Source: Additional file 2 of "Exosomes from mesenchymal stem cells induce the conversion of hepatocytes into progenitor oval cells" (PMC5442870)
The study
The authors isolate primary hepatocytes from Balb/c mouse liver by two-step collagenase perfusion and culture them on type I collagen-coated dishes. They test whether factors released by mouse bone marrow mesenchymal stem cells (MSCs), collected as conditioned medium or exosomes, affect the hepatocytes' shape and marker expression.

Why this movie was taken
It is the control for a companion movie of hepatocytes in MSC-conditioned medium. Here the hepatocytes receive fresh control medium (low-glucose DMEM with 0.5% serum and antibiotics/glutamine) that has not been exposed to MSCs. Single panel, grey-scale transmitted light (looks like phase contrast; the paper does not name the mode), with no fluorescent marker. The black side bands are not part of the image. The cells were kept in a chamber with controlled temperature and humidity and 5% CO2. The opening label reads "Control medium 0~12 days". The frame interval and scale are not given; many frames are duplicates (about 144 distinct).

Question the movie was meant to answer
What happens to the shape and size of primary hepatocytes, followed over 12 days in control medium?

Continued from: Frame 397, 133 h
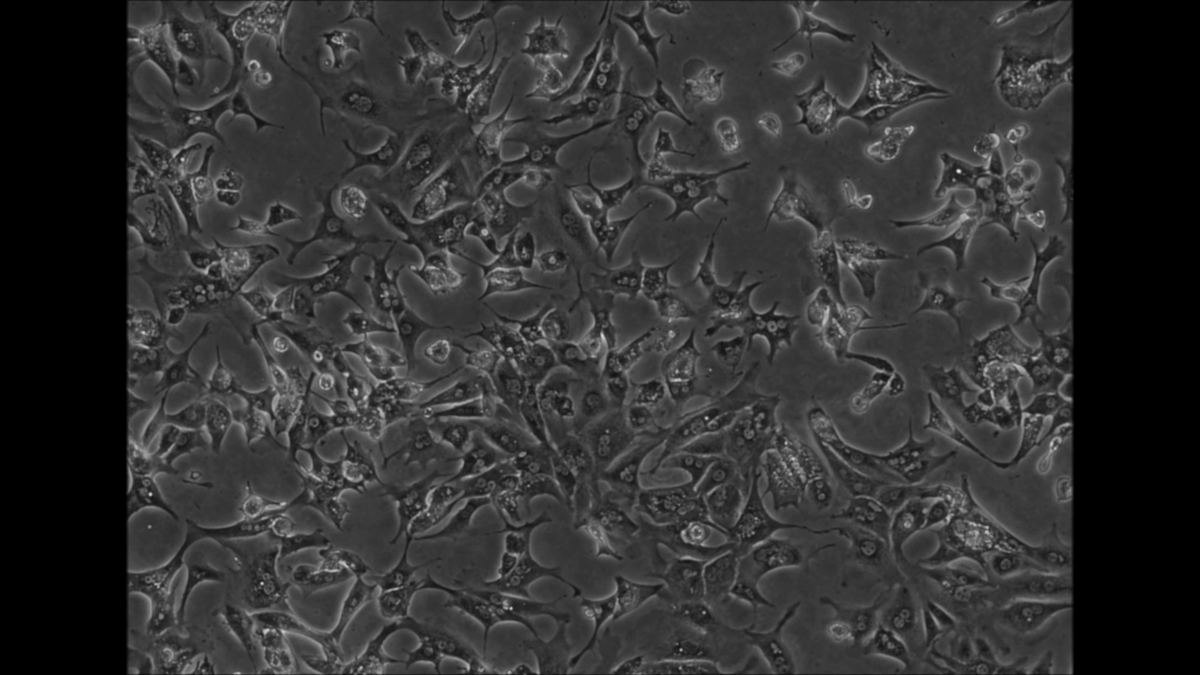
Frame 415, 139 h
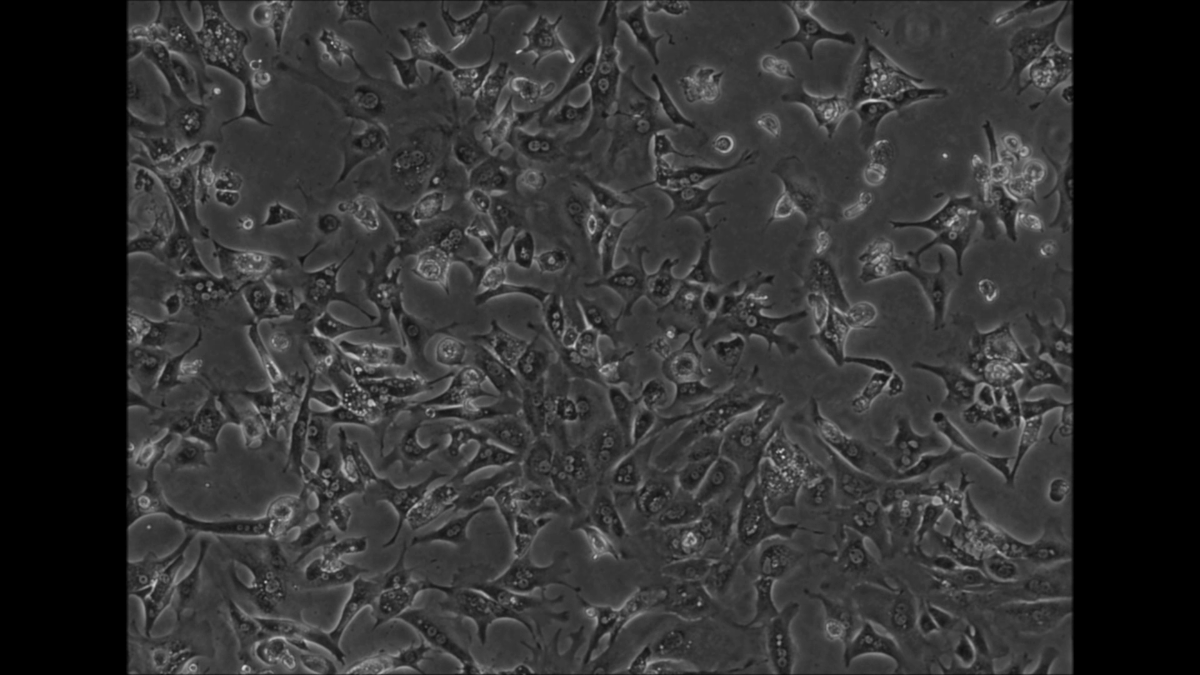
The upper right hepatocytes keep failing to hold the collagen, but as a patchy decline rather than another wave of release. Beside the right-hand island, a stretched, hooked cell collapses into a small refractile body by 135 h and does not respread. The island above it loses cell area as rounded, haloed spheres gather around it, densely clustered by 139 h. Blebbing and fragmentation during apoptosis, or secondary necrosis, would fit; weakly attached rounded cells could look alike. Bodies left from 133 h also stay unspread, which strengthens the case for death.

Nearby survivors still remodel. A broad, thin cell narrows from about 137 h, and by 139 h appears joined to a granular neighbour that has left the central chain, so contacts can form as others break.

In the lower centre, hepatocytes close an oval gap within their flat polygonal group by 135 h, probably by spreading. This supports the idea that cells in connected groups are better anchored. Just below, the two probable daughters flatten and move further apart, and by 139 h one shows a clear nucleus, which strengthens the reading of a completed division. No second division is clear.

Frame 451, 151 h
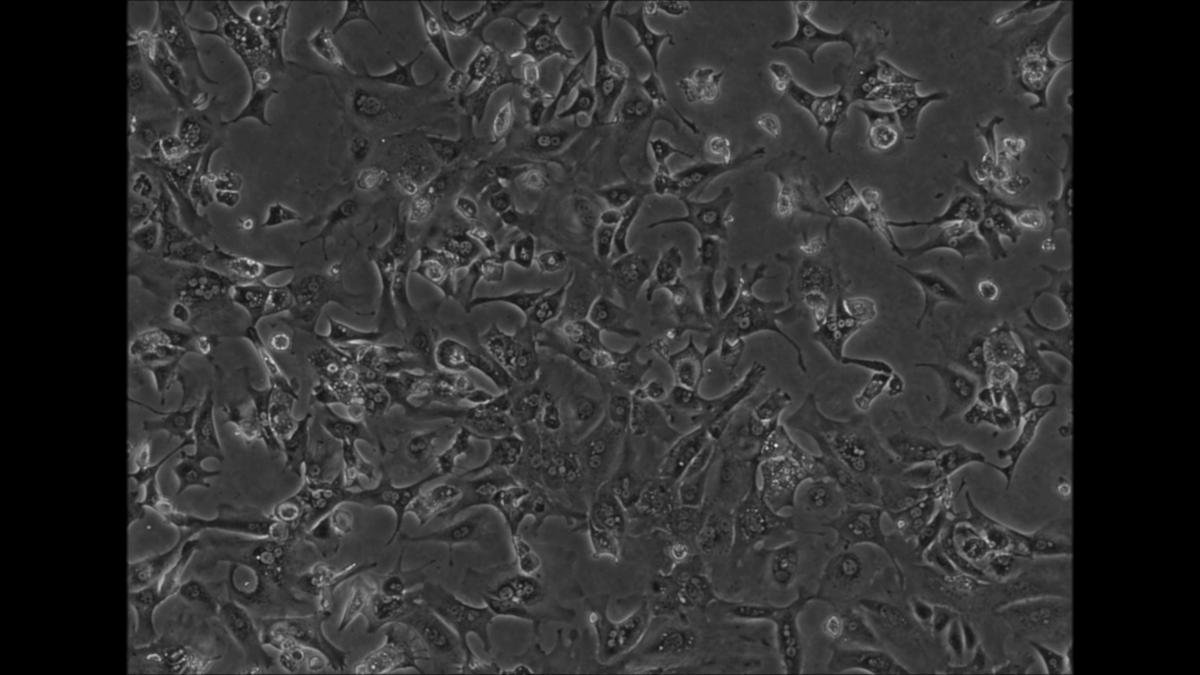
The upper right hepatocytes now sort into survivors that keep moving and bodies that do not recover. The contact noted at 139 h was brief: by 141 h the thin cell is a separate spindle. It narrows further by 145 h, then turns and spreads into a star shape by 151 h, so narrowing was reversible. Its former granular partner attaches to the island on its right by about 143 h and holds a long, straight bridge while spreading. New adhesion under tension probably stabilises it.

Nearby, a rounded doublet shifts to the island above by 145 h, appearing as one granular sphere that stays unspread; passive drift or weak adhesion could explain this. The sphere cluster thins into a smaller, ragged clump, strengthening the case for fragmentation and death, though loose bodies may simply wash away.

In the lower centre, connected cells stay flat and broad, with large clear nuclei, again supporting better anchorage in groups. No division is clear, and the upper right bare areas remain.

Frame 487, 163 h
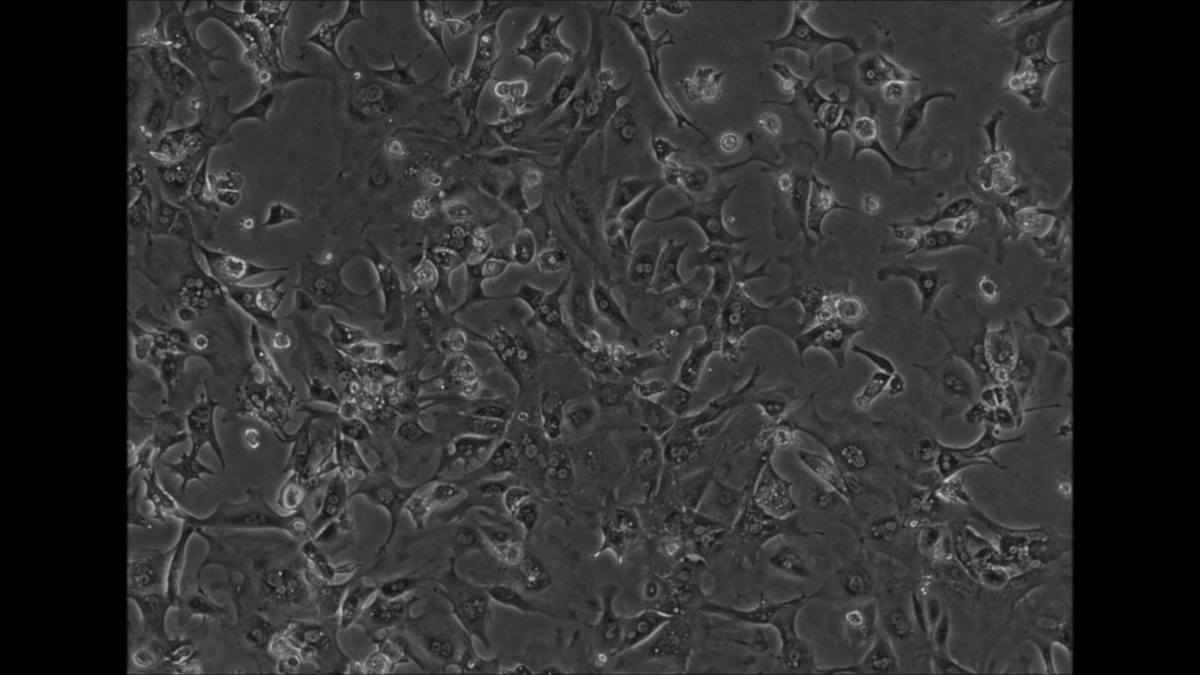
The hepatocytes keep swapping contacts, and rounding now spreads beyond the upper right. In the lower left, a granular cell at the rim of the large bay pulls back to a bright-tipped remnant by 155 h. From 157 h a small refractile body lies in that bay and does not respread, so release followed by death is likely, though detachment alone could look similar. The large haloed cell at the bay's corner stays round. Just below, neighbours close an oval gap by about 157 h, probably by spreading, so repair and loss occur side by side.

In the upper right, the long straight bridge does not snap: by about 159 h it has shortened and thickened, and the granular cell has been reeled in against the right-hand island, with only a fine thread left behind it. The new adhesion therefore held, and contraction along the bridge probably drew the two together. The island above loosens into separate angular cells and spindles. By 163 h a long process extends from the granular sphere or a cell beneath it, so its failure to recover is uncertain.

A two-lobed, haloed body in the upper centre persists for several hours without spreading, so division cannot be claimed. Flat connected groups survive below.

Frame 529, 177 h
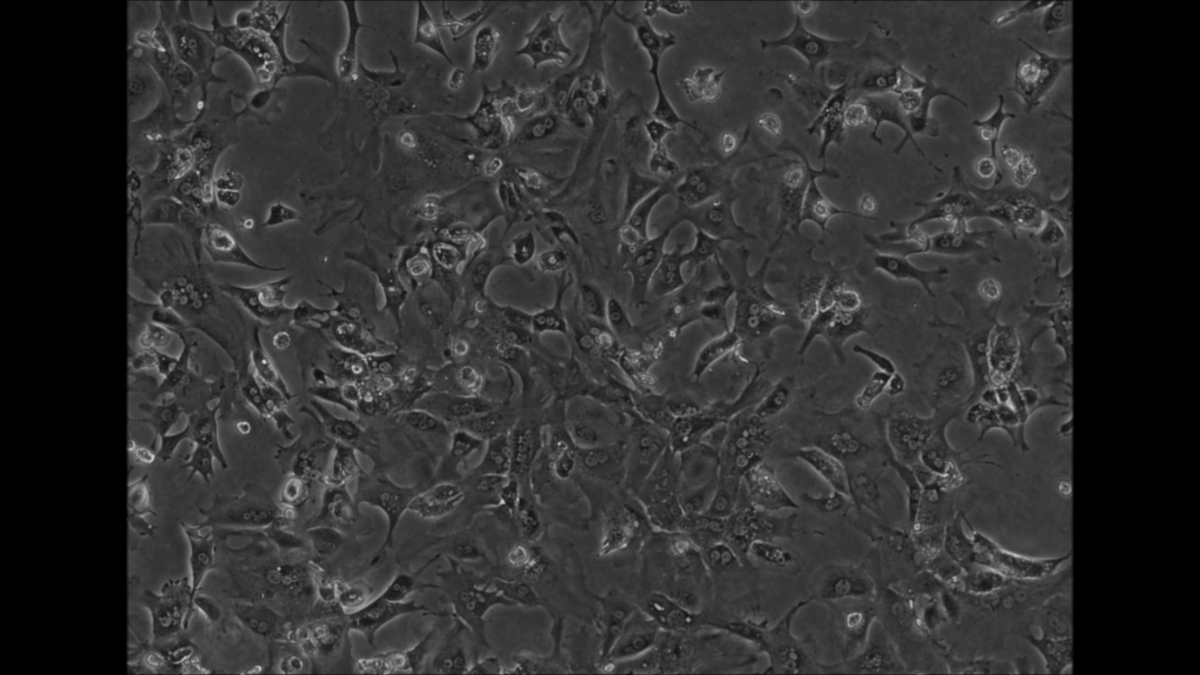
The hepatocytes in the lower left lose several tethers in sequence, but some recover. From about 170 h the droplet-filled cell beside the tall column lets go and rounds into a bright sphere, so the gap opens outward, while another neighbour at the bay's edge also turns bright. The column is first drawn into a long, taut strand. By about 173–175 h it spreads again into a wedge with a clear nucleus, still tapering to a taut foot, and the rounded cell beside that foot flattens by 177 h into a granular patch with a dark, spiky edge. One failed adhesion probably shifts actomyosin load onto the next, though independent weakening could look the same; here release is partly reversible.

The star-shaped cell inside the bay keeps its hold and reaches its upper neighbour from about 170 h, whereas the loose refractile body moves about without spreading, strengthening the case for death. The two-lobed body in the upper centre gives way to angular, granular cells by 177 h; it may have flattened or detached, so division remains unproven.

In the lower right, cells draw into a long, bright-edged spindle as the gap widens. Flat groups in the lower centre stay connected, consistent with shared anchorage.

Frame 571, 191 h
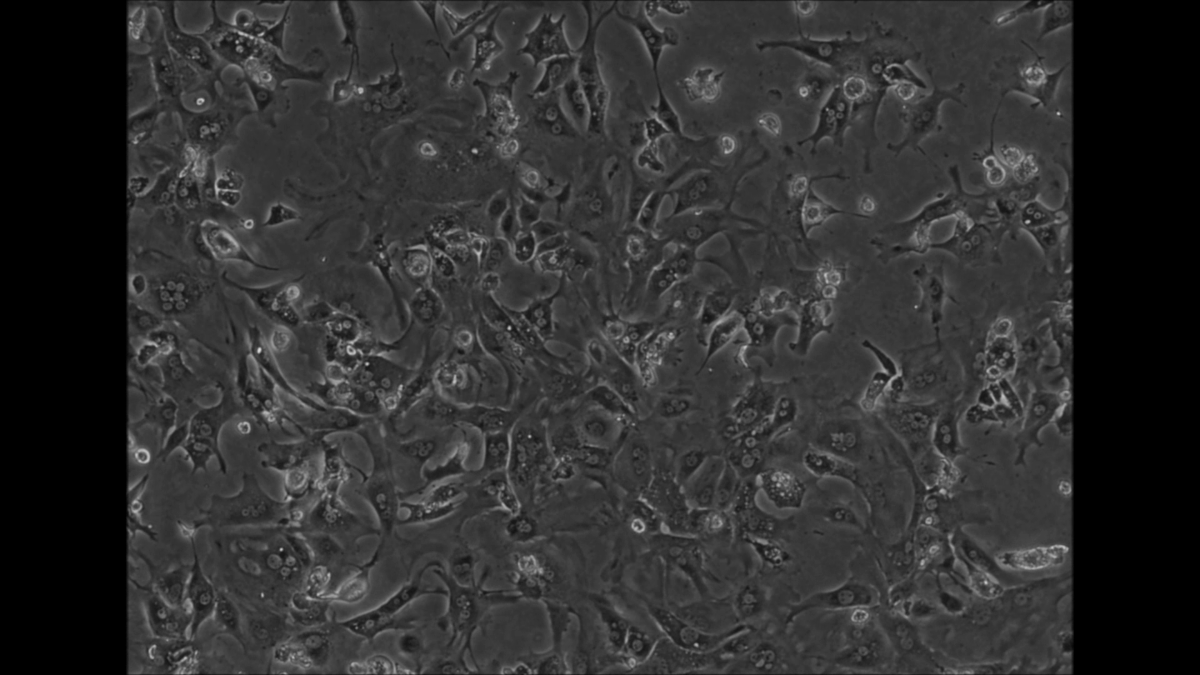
The hepatocytes continue to reshape rather than recover a uniform epithelium, with contraction and spreading occurring at different sites. In the lower right, the long spindle lets go of the gap's edge and contracts into a compact, bright body by about 179 h, becoming a rod by 182 h, and it does not respread by 191 h; adhesion failure under actomyosin tension is likely, but death is unproven.

Beside the droplet-rich cluster in the left half, a haloed sphere gives way at about 181 h to a droplet-filled, ragged patch next to it, which then shrinks and flattens. A broad cell may have contracted and partly respread, or the sphere may have ruptured and scattered its contents.

In the centre, neighbours close an oval gap by about 187 h, probably by protrusion and sliding. Near the right-hand gap, a spindle rounds at 189 h and re-elongates in a new direction by 191 h, showing that rounding can be a brief step in motility. Long, parallel cells at the left strengthen the drift from compact shape; hepatocyte identity remains unproven.

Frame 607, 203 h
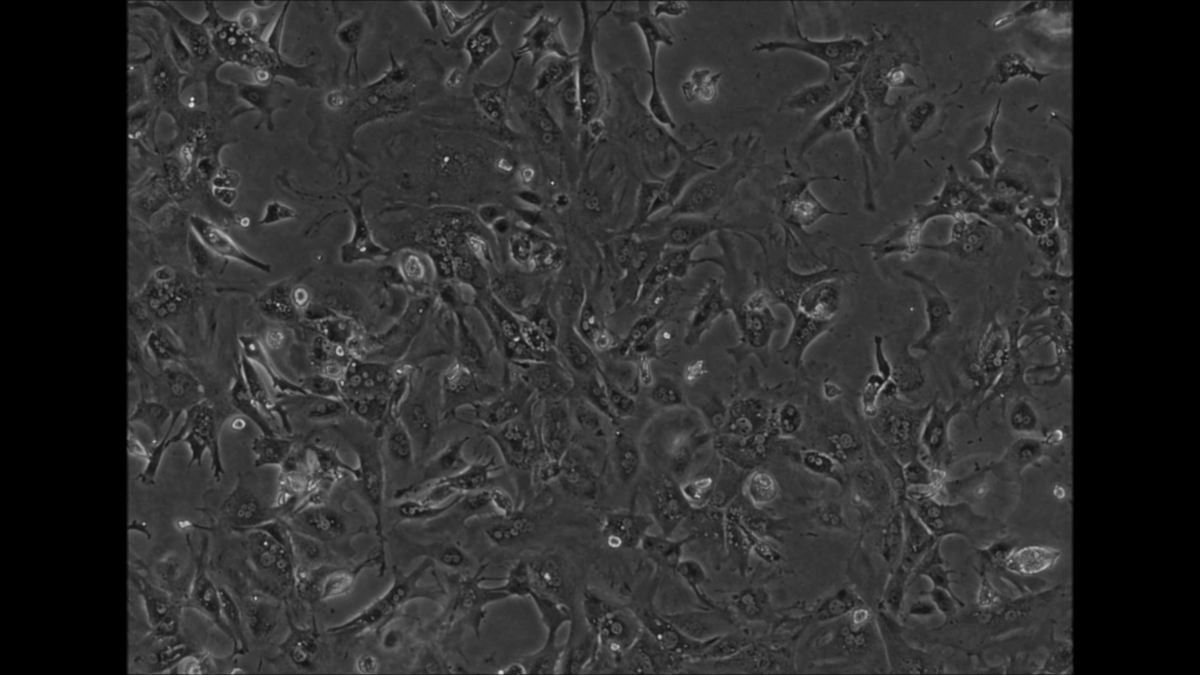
The hepatocytes remodel slowly until about 201 h, then the culture is sorted by adhesion: by 203 h many rounded bodies have gone together while most spread cells remain. The sphere cluster in the upper right, several haloed spheres around the neighbouring island, and a bright, granular clump at the right edge are lost, the last leaving ragged outlines and bare patches. A medium change probably washed off bodies with few integrin contacts, and the blurred, out-of-focus discs now present suggest disturbed, floating material. This fits dead or dying cells, but removal proves only weak attachment. Some compact bodies resist, including the bright rod in the lower right.

Before this, the spindle by the right-hand gap contracts into a small star at about 195 h, then re-elongates into a broad, curved cell by 201 h, so its contraction is again reversible. Above the droplet-rich cluster, a cell becomes triangular with a long process from about 195 h. In the centre, a granular clump breaks up as flat neighbours stay connected. No division is clear.

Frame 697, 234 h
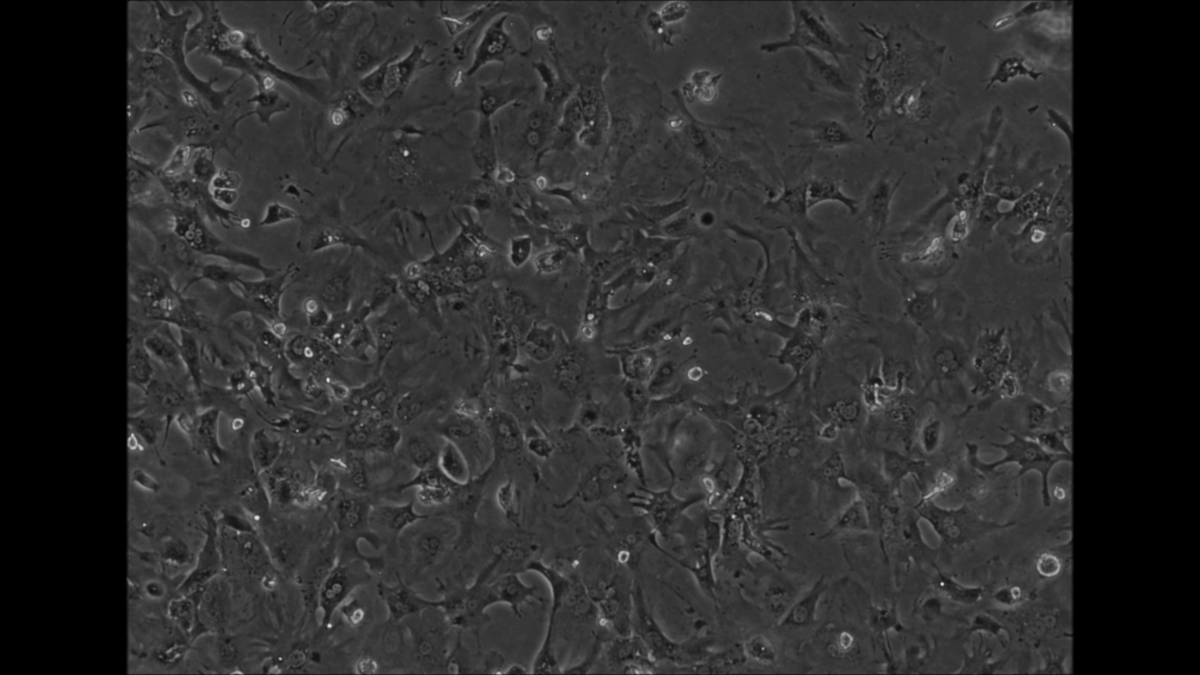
The hepatocytes mostly flatten and lose their bright-edged spindle outlines, so more of the collagen is now covered by broad, very thin cells with large clear nuclei. In the lower left, a bundle of taut spindles sinks into this sheet by about 213–219 h. Lower tension with renewed spreading would explain it, consistent with continued dedifferentiation; non-parenchymal cells could contribute. In the upper right, the star-shaped cells and their long arms give way to a thin, ragged, granular patch, either spread or degenerating.

Contraction continues locally. Around the bay at the lower edge, the curved rim cell thickens until about 219 h, then straightens into a narrow strand by 234 h. In the left half, one cell rounds at about 224–229 h and elongates again by 234 h, without clear daughters.

At the lower right, the bright granular body that survived the wash breaks up by 213 h and is gone by about 224 h, which favours death over recovery. Dark, spiky granular remnants spread in the lower centre, probably from retracting or failing cells.

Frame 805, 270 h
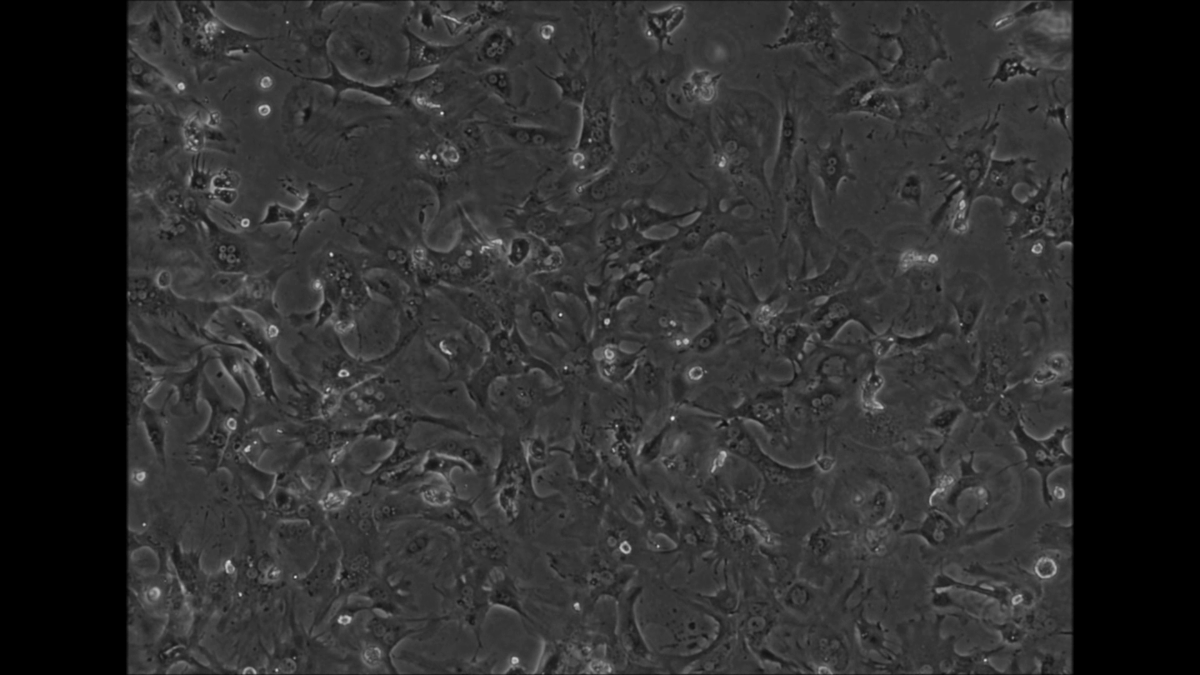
The hepatocytes swing back from flattening towards contraction, so the thin sheet at 234 h was not a stable end state. In the left half, smooth, rounded bays open among the thin cells from about 252 h and remain prominent at 270 h, while neighbours draw into bright-edged bands. Actomyosin pull along free edges between adhesions probably explains this, as in the early bays.

Shape changes remain two-way. The raised oval cell in the lower left flattens by 246 h. In the upper left, a long spindle containing several round bodies (nuclei or vacuoles) shortens into a compact, spread cell by 264 h, and a broad, clear-nucleated cell spreads above a branched, contracted one. In the upper right, ragged but distinct cells persist, so the granular patch was not simply degenerating.

In the upper left, a refractile body at 264 h gives way to two small, round bodies by 270 h. Division of a small cell is possible, but fragmentation or drifting debris fits equally well.

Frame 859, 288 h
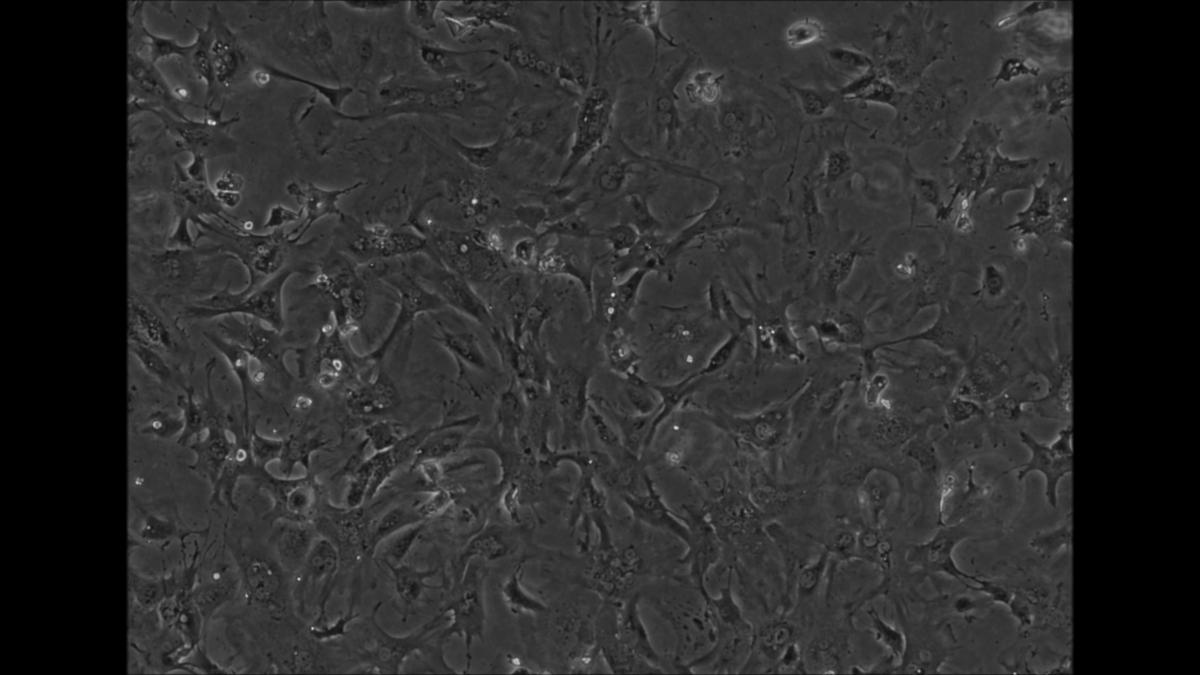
The hepatocytes lose another set of weakly held bodies between 273 and 276 h, while spread cells keep reshaping. Many refractile bodies vanish together, from about 49 bright objects to 19, including the large haloed sphere at the lower right. The field jumps at this step, as it did at 67, 133 and 203 h, so another medium change is likely; this again shows weak attachment rather than proving death. Of the two small round bodies in the upper left, one goes then and the other stays unspread to 288 h, which weakens the case for division.

In the left half, the bright-edged bands thin. A broad, dark cell stretches into a long concave form from about 279 h, and a taut process turns a rounded bay into an angular one, consistent with actomyosin pull between adhesions. Dark, retraction-like spikes appear at the lower left around 279–282 h. In the centre, a long branched strand forms by 282 h. A ragged upper right cell becomes a haloed body by 288 h; contraction, death or mitotic entry could explain it.

By day 12, flat, star-shaped and spindle cells dominate over compact polygons, probably reflecting dedifferentiation, with non-parenchymal cells possible.

